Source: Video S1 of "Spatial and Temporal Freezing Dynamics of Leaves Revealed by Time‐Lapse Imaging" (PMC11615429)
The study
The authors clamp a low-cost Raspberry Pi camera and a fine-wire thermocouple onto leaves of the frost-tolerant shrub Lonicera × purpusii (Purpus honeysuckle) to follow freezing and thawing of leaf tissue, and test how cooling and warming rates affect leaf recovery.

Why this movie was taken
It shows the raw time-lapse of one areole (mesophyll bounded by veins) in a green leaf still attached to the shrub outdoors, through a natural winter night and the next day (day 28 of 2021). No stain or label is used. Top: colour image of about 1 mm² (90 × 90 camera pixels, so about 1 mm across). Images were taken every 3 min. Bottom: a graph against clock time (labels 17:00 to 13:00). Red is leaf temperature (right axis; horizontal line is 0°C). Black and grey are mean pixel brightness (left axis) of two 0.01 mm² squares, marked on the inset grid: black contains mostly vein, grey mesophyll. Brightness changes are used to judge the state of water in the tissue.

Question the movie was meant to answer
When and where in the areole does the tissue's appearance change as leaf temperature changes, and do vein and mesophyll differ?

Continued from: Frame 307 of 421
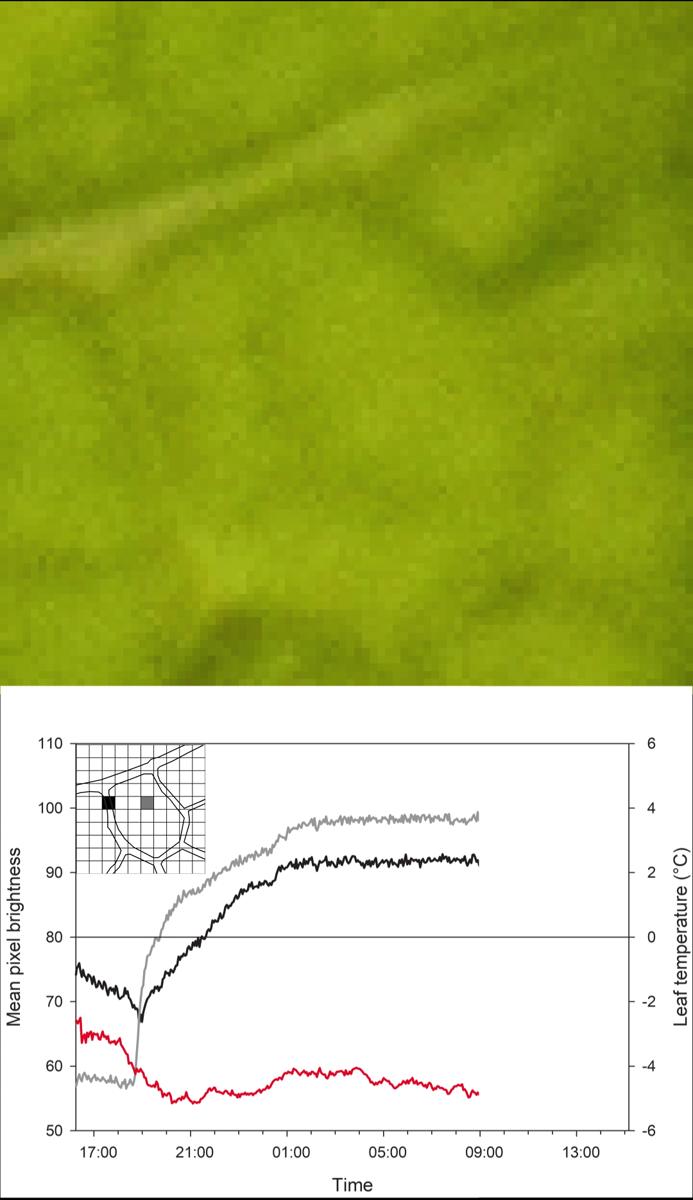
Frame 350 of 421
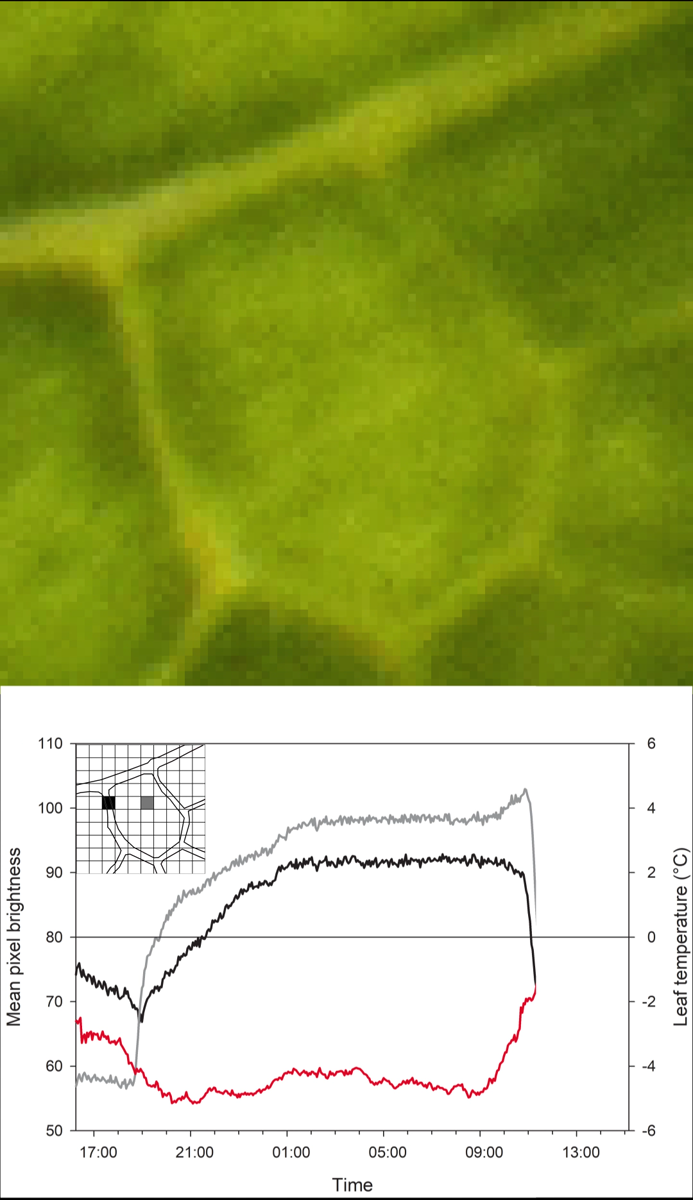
The leaf is now thawing: extracellular ice is probably melting and the cells are taking the water back. Ice exerts a water potential of about −1.2 MPa per degree below zero, so near −2°C the concentrated sap of winter-hardened cells can plausibly outcompete it, before 0°C is reached.

The areole below the lower junction, the last to brighten overnight, darkens first, from about 09:30 as the leaf warms past −4°C. Mesophyll beside the veins follows, while the sampled interior brightens from 98 to about 103, perhaps as ice recrystallizes or partly melts. Those opposite changes argue against a simple lighting shift. Around 11:00 both squares plunge, mesophyll to the mid-80s and the vein square, which probably covers mainly marginal mesophyll, to about 73. Warming pauses near −2°C for about 15 minutes just then, consistent with melting ice absorbing heat. The veins regain contrast as the tissue around them darkens, and the areole's interior stays lightest, so the thaw runs from its margins inward, the reverse of the evening's outward spread.

At −3°C the mesophyll was near 58 in the evening but about 100 this morning, strengthening the case that it began supercooled. Late-freezing tissue melting first suggests that it held less ice, or more concentrated sap.

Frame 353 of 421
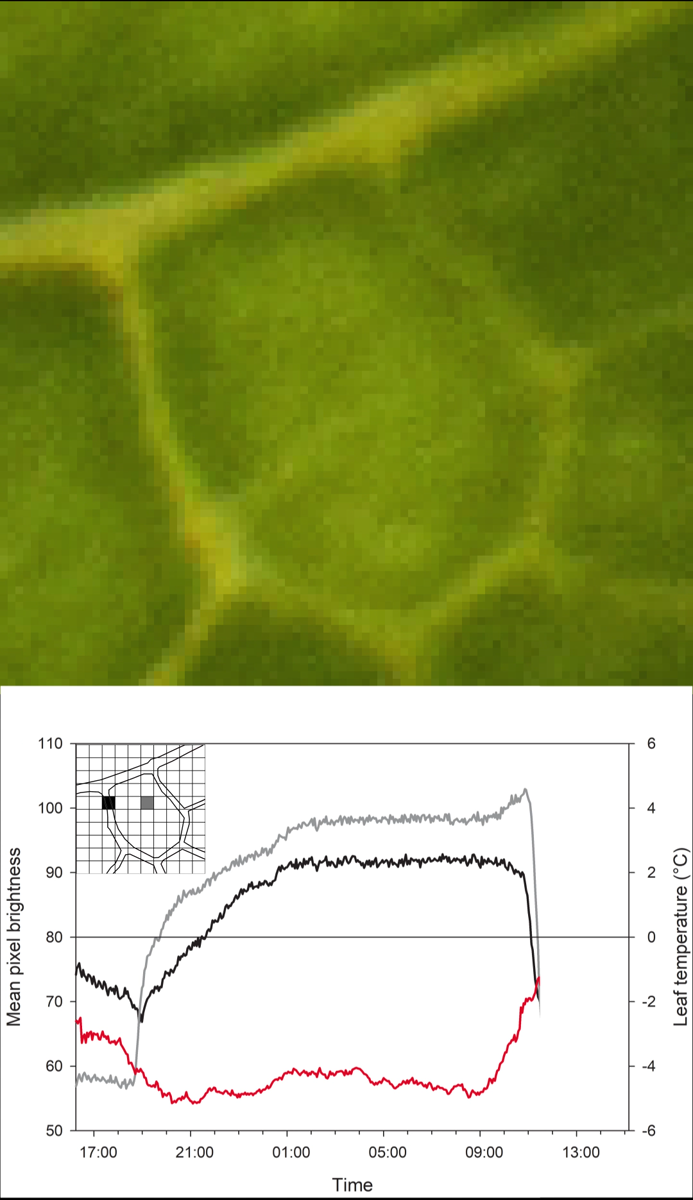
The thaw has reached the areole's interior, where the mesophyll is probably taking back meltwater and re-expanding. In about ten minutes mesophyll brightness falls from the mid-80s to about 70 while the leaf warms only from roughly −1.6 to −1.3°C. At that temperature ice exerts about −1.5 MPa, a plausible solute potential for winter sap, so the remaining ice could melt before the leaf reaches 0°C.

The dark rim inside the veins widens, and the interior dims last, keeping paler islands toward the upper vein and the lower margin. This supports the inward thaw. The vein square slows near 70, but with the vein still at its edge this mostly shows that the marginal mesophyll beside it has nearly finished darkening. A faint strand stands out again from the lower junction into the interior. It lies where a faint strand was already present before freezing, so it is probably a fine veinlet and not ice.

Liquid water lingering in air spaces would also reduce scattering, so darkening alone does not prove cell recovery. Brightness falling below the evening's 58 would suggest such flooding.

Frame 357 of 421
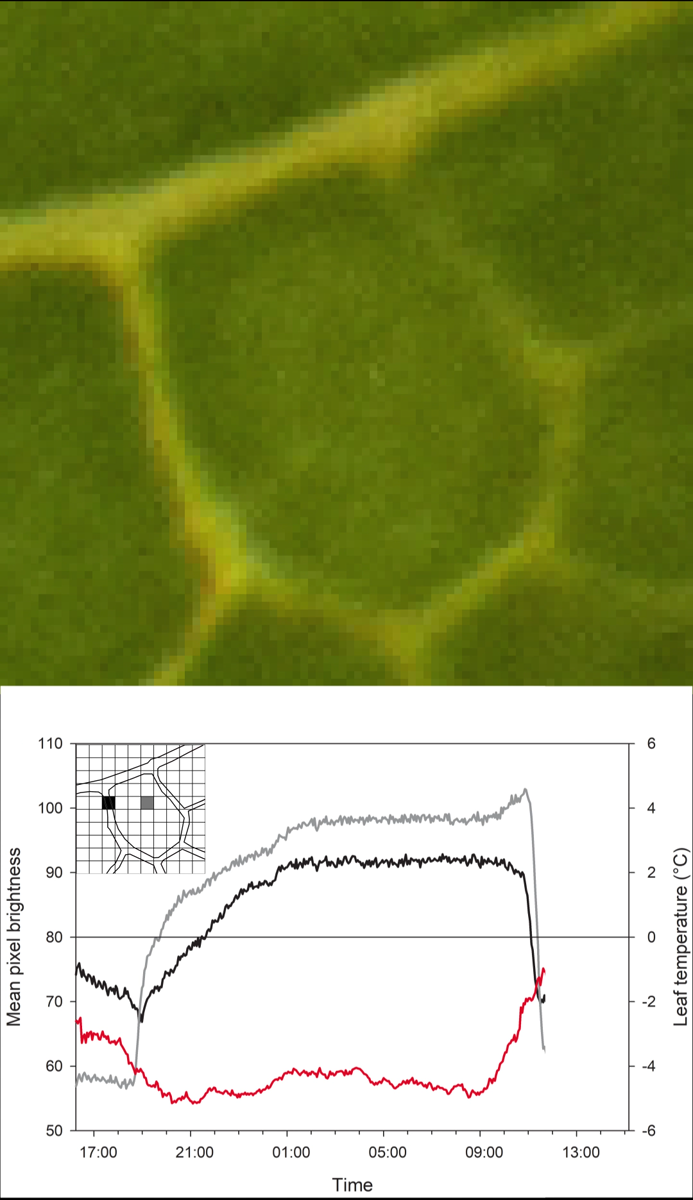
The areole's mesophyll is probably losing its last substantial extracellular ice, with the cells reabsorbing meltwater. Its brightness falls from about 70 to 63 and then slows, as the leaf warms from roughly −1.3 to −1.0°C. The pale islands dissolve into a broad interior that is still faintly lighter than its rim, and the neighbouring areoles lose their lighter patches. Finishing near −1°C fits sap that lowers the melting point, since ice there exerts only about −1.2 MPa, though a small thermocouple offset would shift that value.

The vein square, probably covering mainly marginal mesophyll, has already levelled at 70–71 while the interior was still darkening, supporting a thaw that ended earlier at the margins. The faint strand from the lower junction loses most of its prominence, but it remains where it was before freezing, as expected of a fine veinlet whose surroundings have thawed.

Mesophyll remains a few points above its evening 58, which gives no sign of extra darkening from flooded air spaces but leaves room for incomplete rehydration or trace ice in the centre.

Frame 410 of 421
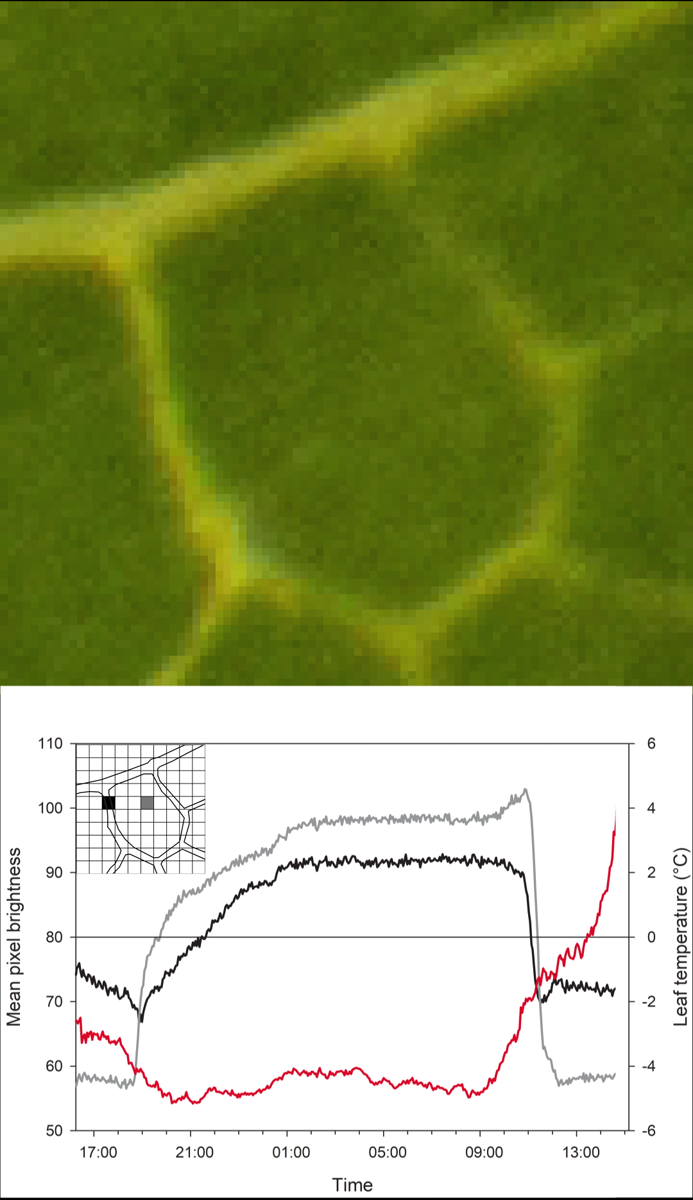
The leaf completes its thaw, and the mesophyll has probably regained most of its water. Brightness falls on from about 63 to 57–58 by roughly 12:15, near −0.7°C, and the last pale interior evens out. It then stays flat while the leaf crosses 0°C at about 13:20 and warms steeply to above 3°C, so little optically visible ice remained at 0°C.

A leaf well above freezing now matches the evening's 58, which is the best evidence that its mesophyll began the night unfrozen and supercooled near −3°C. The final rapid warming could reflect sun or the end of melting nearby.

The vein square recovers slightly from 70 to 72–73 because the vein shifts back into it by about 0.015 mm, and it then stays nearly level through the warming. This is movement of the leaf, perhaps helped by regained turgor, and not refilling or rewarming of the xylem. The vein itself has almost its evening brightness.

In leaves damaged by ice, such as frost-sensitive potato, tissue turns water-soaked and dark (PMC6914373). No lasting darkening below 58 appears here, which suggests intact membranes but does not prove survival.

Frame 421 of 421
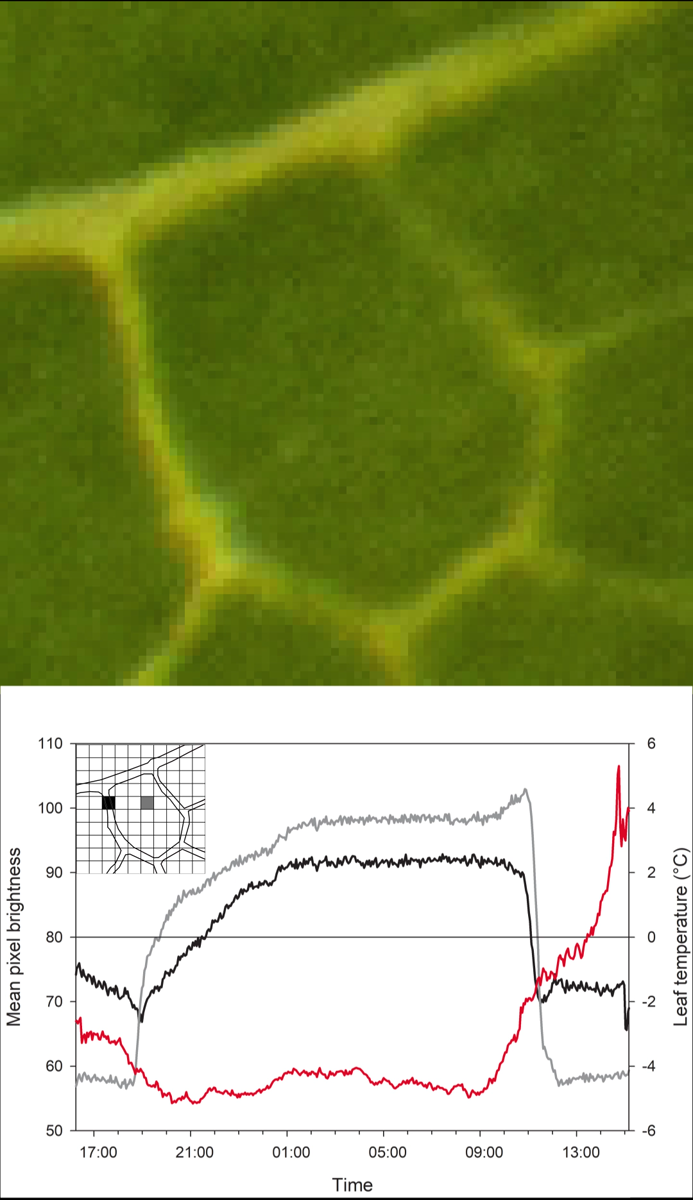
The thawed mesophyll holds its recovered state. Its brightness stays near 58–59 while the leaf warms to about 5°C and then swings between roughly 3 and 4°C, swings too fast for melting and more likely caused by sun and wind. No late darkening suggests that leaked sap is not flooding the air spaces, although hours after thaw are too few to prove survival.

The vein square drops abruptly from 72 to about 66, then partly recovers to 69. This is not vein physiology: the whole vein network shifts sideways by about 0.03 mm, moving the vein partly out of its fixed 0.1 mm square. Leaf movement, perhaps from wind or sun-driven warming, could cause this. The slower slide of the evening had the same cause, so the vein square cannot stand for the vein through the night. Followed where it actually lies, the vein keeps nearly the same brightness before freezing, frozen and thawed.

A faint pale streak persists in the interior well above 0°C, in the place it held before freezing, which confirms a permanent strand, probably a fine veinlet, and rules out late-melting ice there.

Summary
Frost-tolerant leaves generally survive by letting ice form outside their cells. The ice draws water from supercooled sap, and the shrunken cells escape lethal internal ice; on thawing they take the water back. Here brightness reports this only indirectly, probably through cell shrinkage and ice changing how light scatters.

From 16:15 to about 18:30 the mesophyll probably stayed supercooled, near 58 in brightness, as the leaf cooled from about −3 to −4°C. Separate patches then appeared inside three areoles within minutes of each other and grew outward to the bounding veins. The sampled square jumped to about 70 by 19:00 and 80 by about 19:40. Other areoles followed, the one below the lower junction only around midnight. Brightness crept up to 98 by about 02:00 and stayed there until morning at −4 to −5°C.

Warming raised it to 103, then thaw darkened the areole from its margins inward, mostly between 11:00 and 11:45. Mesophyll returned to 57–58 by 12:15, about an hour before the leaf crossed 0°C. No lasting extra darkening suggested flooding by leaked sap, but survival was not tested.

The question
Mostly answered. Mesophyll brightens abruptly near −4°C (frames 45–66), plateaus (201–307) and darkens between about −2 and −0.7°C (343–370). It therefore depends on freezing history, not temperature alone. Within the areole brightening runs from the interior outward, and darkening from the veins inward.

Vein and mesophyll do differ, but the vein trace does not show it properly. The leaf slid sideways by 0.02–0.03 mm in the evening, carrying the vein to the edge of its fixed square, so the trace's early decline and much of its later rise come from movement and from mesophyll beside the vein. Followed in place, the thick upper vein changes by less than a tenth while the mesophyll brightens by about two thirds. The veins fade from view because the mesophyll comes to match them. Whether the xylem froze is unresolved. Cooling pauses for about 20 minutes during the jump, a possible faint exotherm, but similar pauses occur without brightening.

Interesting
Areoles change one at a time, each from its own interior patch, with a sharp boundary at the veins. The sampled areole's patch begins near the end of a fine strand, probably a blind-ending veinlet. Ice might leave the xylem there, while sheath tissue slows its spread between areoles. The delay is clear; the entry route is a guess. Cryo-scanning electron microscopy of leaves fixed mid-spread, or comparing species with and without sheath extensions, would test it.

Last frozen is first thawed. The areole below the lower junction brightened around midnight, about five hours after the earliest three, and darkened about half an hour before them. Late areoles beyond the far margin also darkened early. Later tissue may hold less ice or more concentrated sap. The order is clear in this one leaf; the cause is unknown. Sap osmolality and local ice imaging, areole by areole, would separate these.

Sampled mesophyll brightens from 98 to 103 while warming, as tissue beside the veins darkens. Ice may recrystallize or partly melt before cells refill. Repeated slow warming with polarized-light imaging would help, and electrolyte leakage or fluorescence would test survival.

